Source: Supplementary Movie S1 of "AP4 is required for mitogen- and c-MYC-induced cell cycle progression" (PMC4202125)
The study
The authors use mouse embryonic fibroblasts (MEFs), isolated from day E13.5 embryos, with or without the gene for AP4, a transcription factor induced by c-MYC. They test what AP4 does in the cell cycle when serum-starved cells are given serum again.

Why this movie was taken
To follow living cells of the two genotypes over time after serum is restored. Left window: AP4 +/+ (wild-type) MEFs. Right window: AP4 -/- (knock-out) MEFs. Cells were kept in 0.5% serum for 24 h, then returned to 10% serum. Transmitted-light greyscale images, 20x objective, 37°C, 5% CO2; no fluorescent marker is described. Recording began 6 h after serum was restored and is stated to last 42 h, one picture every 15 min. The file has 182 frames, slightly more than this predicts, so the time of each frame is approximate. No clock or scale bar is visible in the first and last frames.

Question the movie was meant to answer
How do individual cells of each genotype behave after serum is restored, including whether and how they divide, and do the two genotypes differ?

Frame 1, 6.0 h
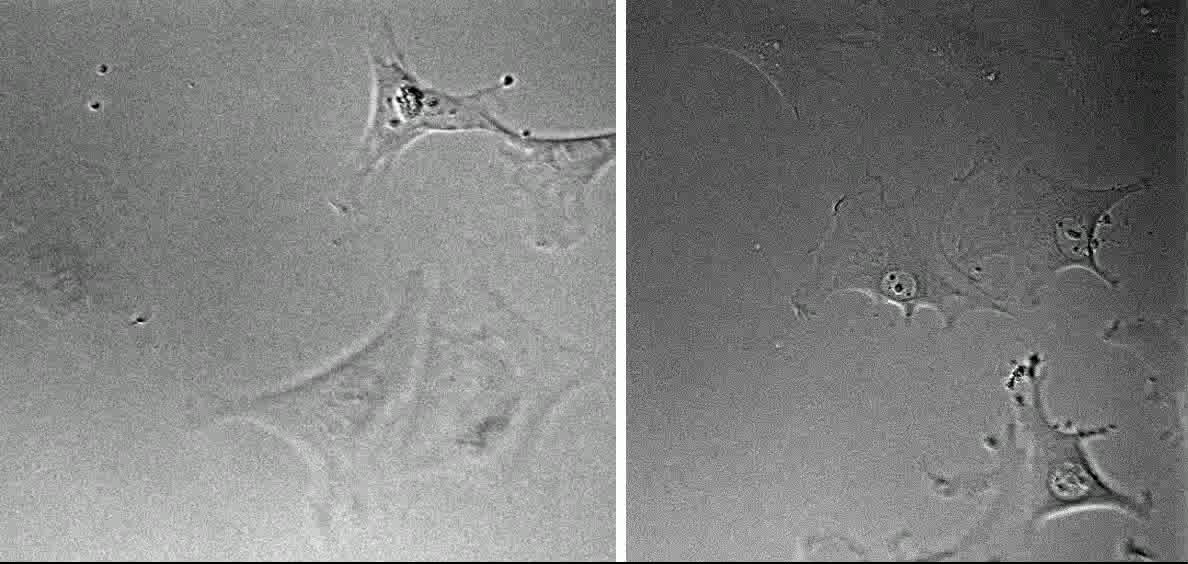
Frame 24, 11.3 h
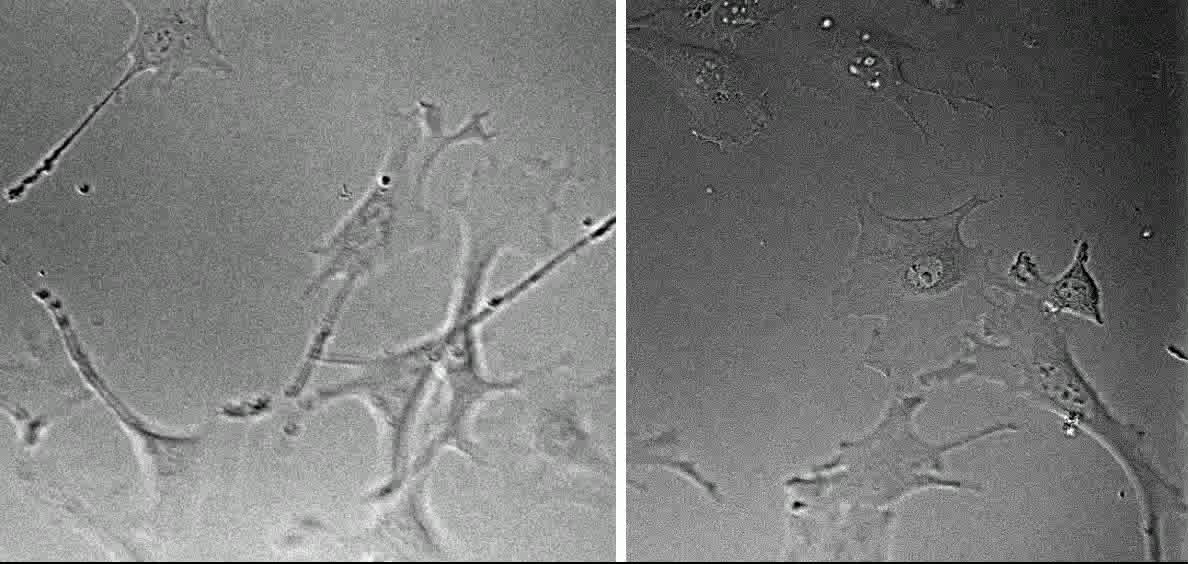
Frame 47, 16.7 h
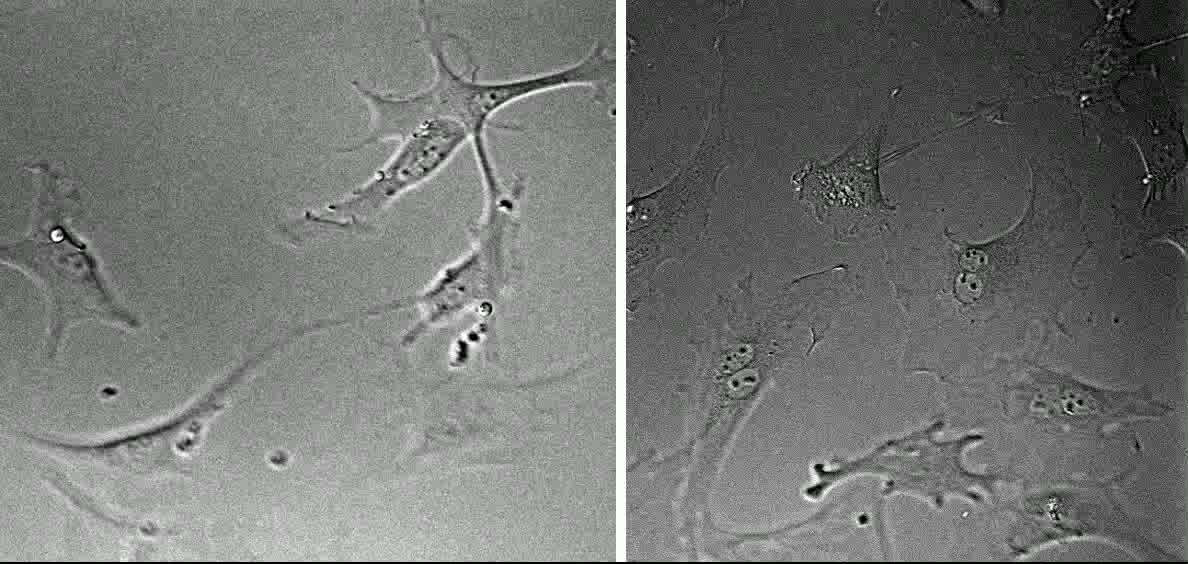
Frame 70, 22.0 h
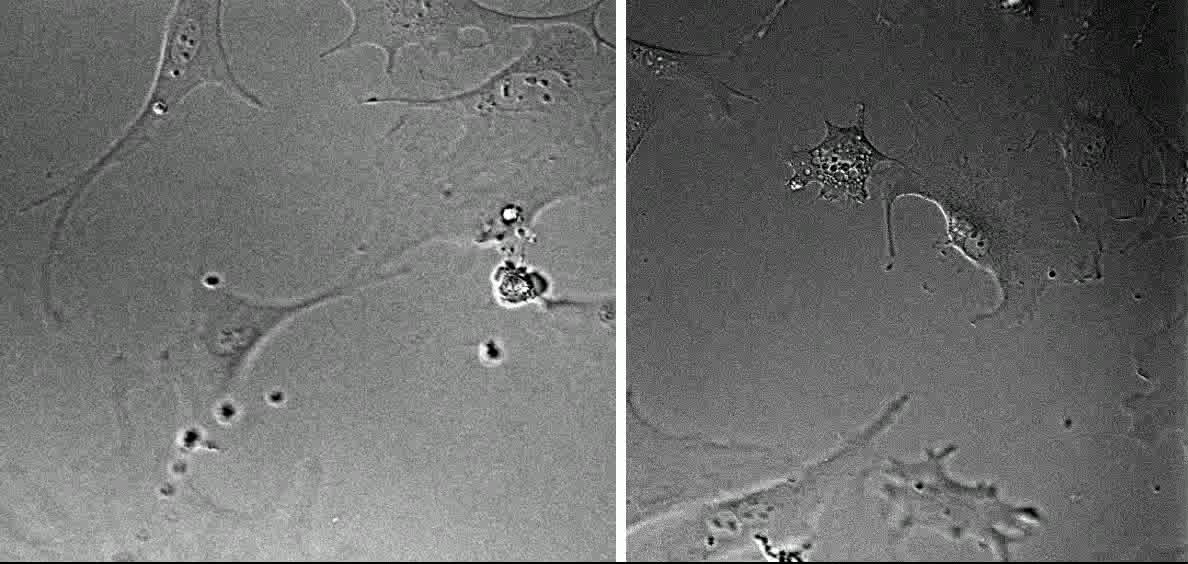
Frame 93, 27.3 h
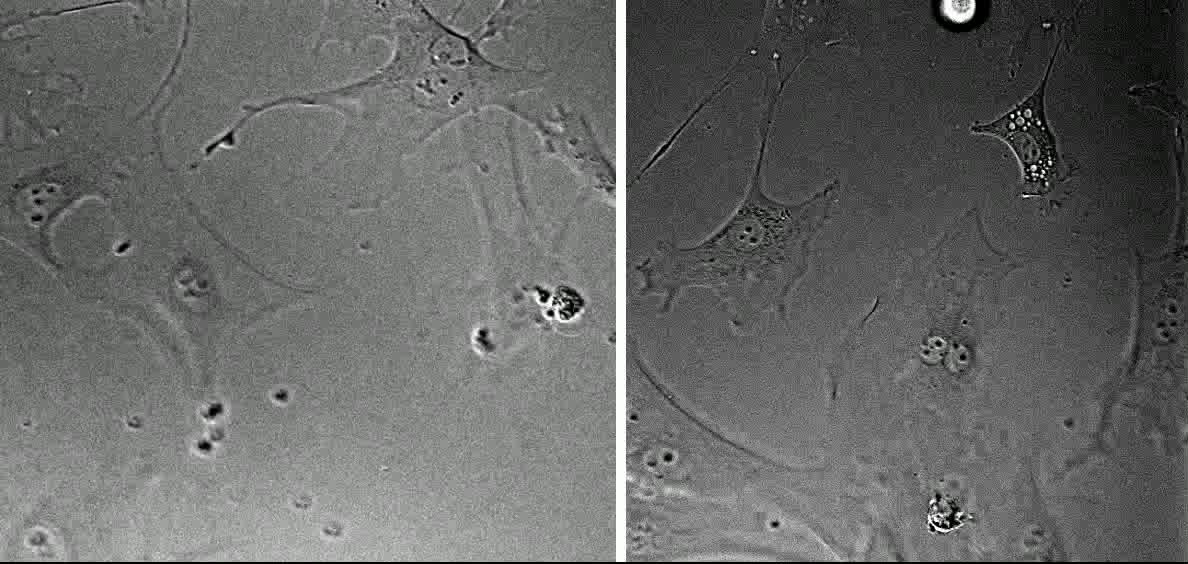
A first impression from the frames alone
The unequal lobes of the central knock-out cell, taken back within about 15 min, could reflect an unstable cortex rather than a normal furrow that regressed late. Seen: the cell is a sphere at 12.5 h, has unequal lobes at 12.7 h, is one ball again at 13.0 h and has two nuclei by 13.2-13.4 h. The wild-type cells cleave into roughly equal lobes that stay apart. Known: cells with poorly anchored contractile rings or an overactive polar cortex can push cytoplasm from side to side before becoming binucleate, whereas loss of late abscission factors usually lets the furrow close and reopen later. Inference: the failure here is early and concerns cortical mechanics or ring anchoring. The blebbing knock-out split at 6.5 h could be another outcome of the same instability. One picture per 15 min cannot separate oscillation from a single regression.

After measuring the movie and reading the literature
Failed knock-out division is real; unstable cortex unproven
One mouse cell lacking AP4 began to pinch in two, was one ball again in the next picture 15 minutes later and kept two nuclei, but its lobes were no more unequal than those of five normal cells that divided, and the paper already shows this cell.

First, the limit: the test that matters, fast imaging of ring, cortex and chromosomes, cannot be run on this movie. The event is one cell, its furrow one frame.

When a fibroblast divides, it rounds up, separates its chromosomes and pinches in the middle. The first reader saw a cell lacking AP4 whose pinch vanished by the next picture, and proposed an unstable cell surface rather than an ordinary failed furrow.

The failure is real in that cell. It is a sphere in frame 29, two-lobed in 30, a single ball in 31 and binucleate from 32. The ball has 0.97 of the sphere's area, so the whole cell came back together; another knock-out cell left a ball of 0.70.

The special feature does not hold. Over 15 settings the lobe ratio is 0.78 (0.71-0.86). It is more equal than 3 of 5 dividing wild-type cells and less equal than 2 of 5; an undivided sphere scores 0.60-0.99, so the test detects no excess but is weak. The notch is at mid-length (0.50), and the two nuclei later lie on nearly the same line as the lobes. A correctly placed furrow would leave that, by inference. Blebs are not special: wild-type daughters bleb, and 1 strongly blebbing knock-out cell separated. Mouse L cells that divide also show unequal or shifting lobes.

Some measurements lean the other way. The notch is only about 3 px deep, below all five wild-type cells. The cell moved 14 px aside and back while the usable background moved at most 2.6 px, and the ball's axis had turned. Flow inside an unstable cortex could do this; so could rolling.

Timing survives: failure came within about 30 min of the sphere, whereas bridge-driven failure in human mammary cells takes 4.6-12 h. Since ingression took about 13 min in those cells, one picture per 15 min cannot separate oscillation, weak anchoring and simple regression.

The paper shows this exact cell in Figure 4D as incomplete cytokinesis and suggests DNA breaks or altered CDK activity. Furrow instability from unequal pressure is known, and cultured MEFs become binucleate by failed cytokinesis anyway. Here 1 of 3 knock-out divisions regressed and 0 of 5 wild-type ones were seen to, too few to judge genotype.

By-product: the two Figure 4D series share clock labels but match frames 13-18 and 28-33, and the last two wild-type panels look swapped.

Verdict: event confirmed and already published; excess lobe inequality not found; cortical cause unsupported, not excluded.

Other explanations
1. Unstable polar cortex or poorly anchored ring (first reader's view), about 18%. For: rough narrower upper lobe, 14-px shift of the cell and return, shallow notch, fast return to a ball. Against: no second reversal of lobe size is seen; lobes are not more unequal than wild type; 1 blebbing KO cell divides; polar blebs are normal and relieve pressure (PMC8065111). Its decisive test, fast imaging with markers, cannot be run here.
2. Complete closure and reopening within one 15-min gap, for example on a chromatin bridge, about 6%. For: the paper reports more gammaH2AX foci. Against: in human mammary cells bridge-driven binucleation took 4.6-12 h after anaphase, and the only notch seen is shallow. A fast version cannot be excluded.
3. Mitotic exit with bleb-like shape change and no real furrow, about 5%. For: shallow notch. Against: notch at mid-length, two nuclei later on nearly the same line.
4. Two daughters stacked or out of focus, about 3%. Against: one body with two nuclei stays to the end; area 0.97.
Separate question of cause: spontaneous MEF binucleation unrelated to AP4. Binucleate cells arise in ordinary MEF culture, over 80% of observed genome doublings by cytokinesis failure (PMC13147676). One cell cannot exclude it; the paper's population data (Fig 4A-C) favour an AP4 link.

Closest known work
Nearest: PMC4202125 (source, opened), same cell and same event. Left over: the measured lobe ratio and the early timing of this one cell; no new mechanism.
PMC13147676 (opened, passages): spontaneous binucleation of MEFs, mostly cytokinesis failure, imaged every 20 min. Same outcome and cell type; no AP4.
PMC8065111 (opened, passages): polar actin and blebs; unequal pressure destabilises the furrow; multinucleate HeLa cells. The mechanism proposed by the first reader is known there; not shown here.
PMC4274116 (opened, passages): mouse L-cell divisions include symmetric, asymmetric and redistributing mass. Unequal lobes occur in divisions that succeed.
PMC3343085 (opened, passages): bridge-driven regression 4.6-12 h after anaphase; furrow ingression about 13 min. Same end state, much later.
PMC7914591 (opened, passages): AP4 review, restates the cytokinesis defect.
PMC9137087 (abstract only): AP4 loss, DNA damage, chromosomal instability.

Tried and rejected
Automatic bright-blob detection of mitoses flagged edges and debris in nearly every frame, so both windows were inspected by eye. Watershed lobe splitting did not split the KO cell in frame 30 and was replaced by width profiles, then repeated over 15 settings (a check was the same script stopped by an error). The lobe test is weak: an undivided sphere scores 0.60-0.99, so it shows only that no excess inequality can be detected. Wild-type outlines include retraction fibres. KO frame 41 jumps from 0.08 to 0.67 with erosion because a neighbouring process is included, and is not used. The KO cell at 40-42 was tried as a second regression and left undecided. KO frames 123-125, a rounding in a crowded corner, and KO rounding at the window edges were not counted. Searches found no study of cortical mechanics in AP4-null cells; they cover only open papers by title and abstract.

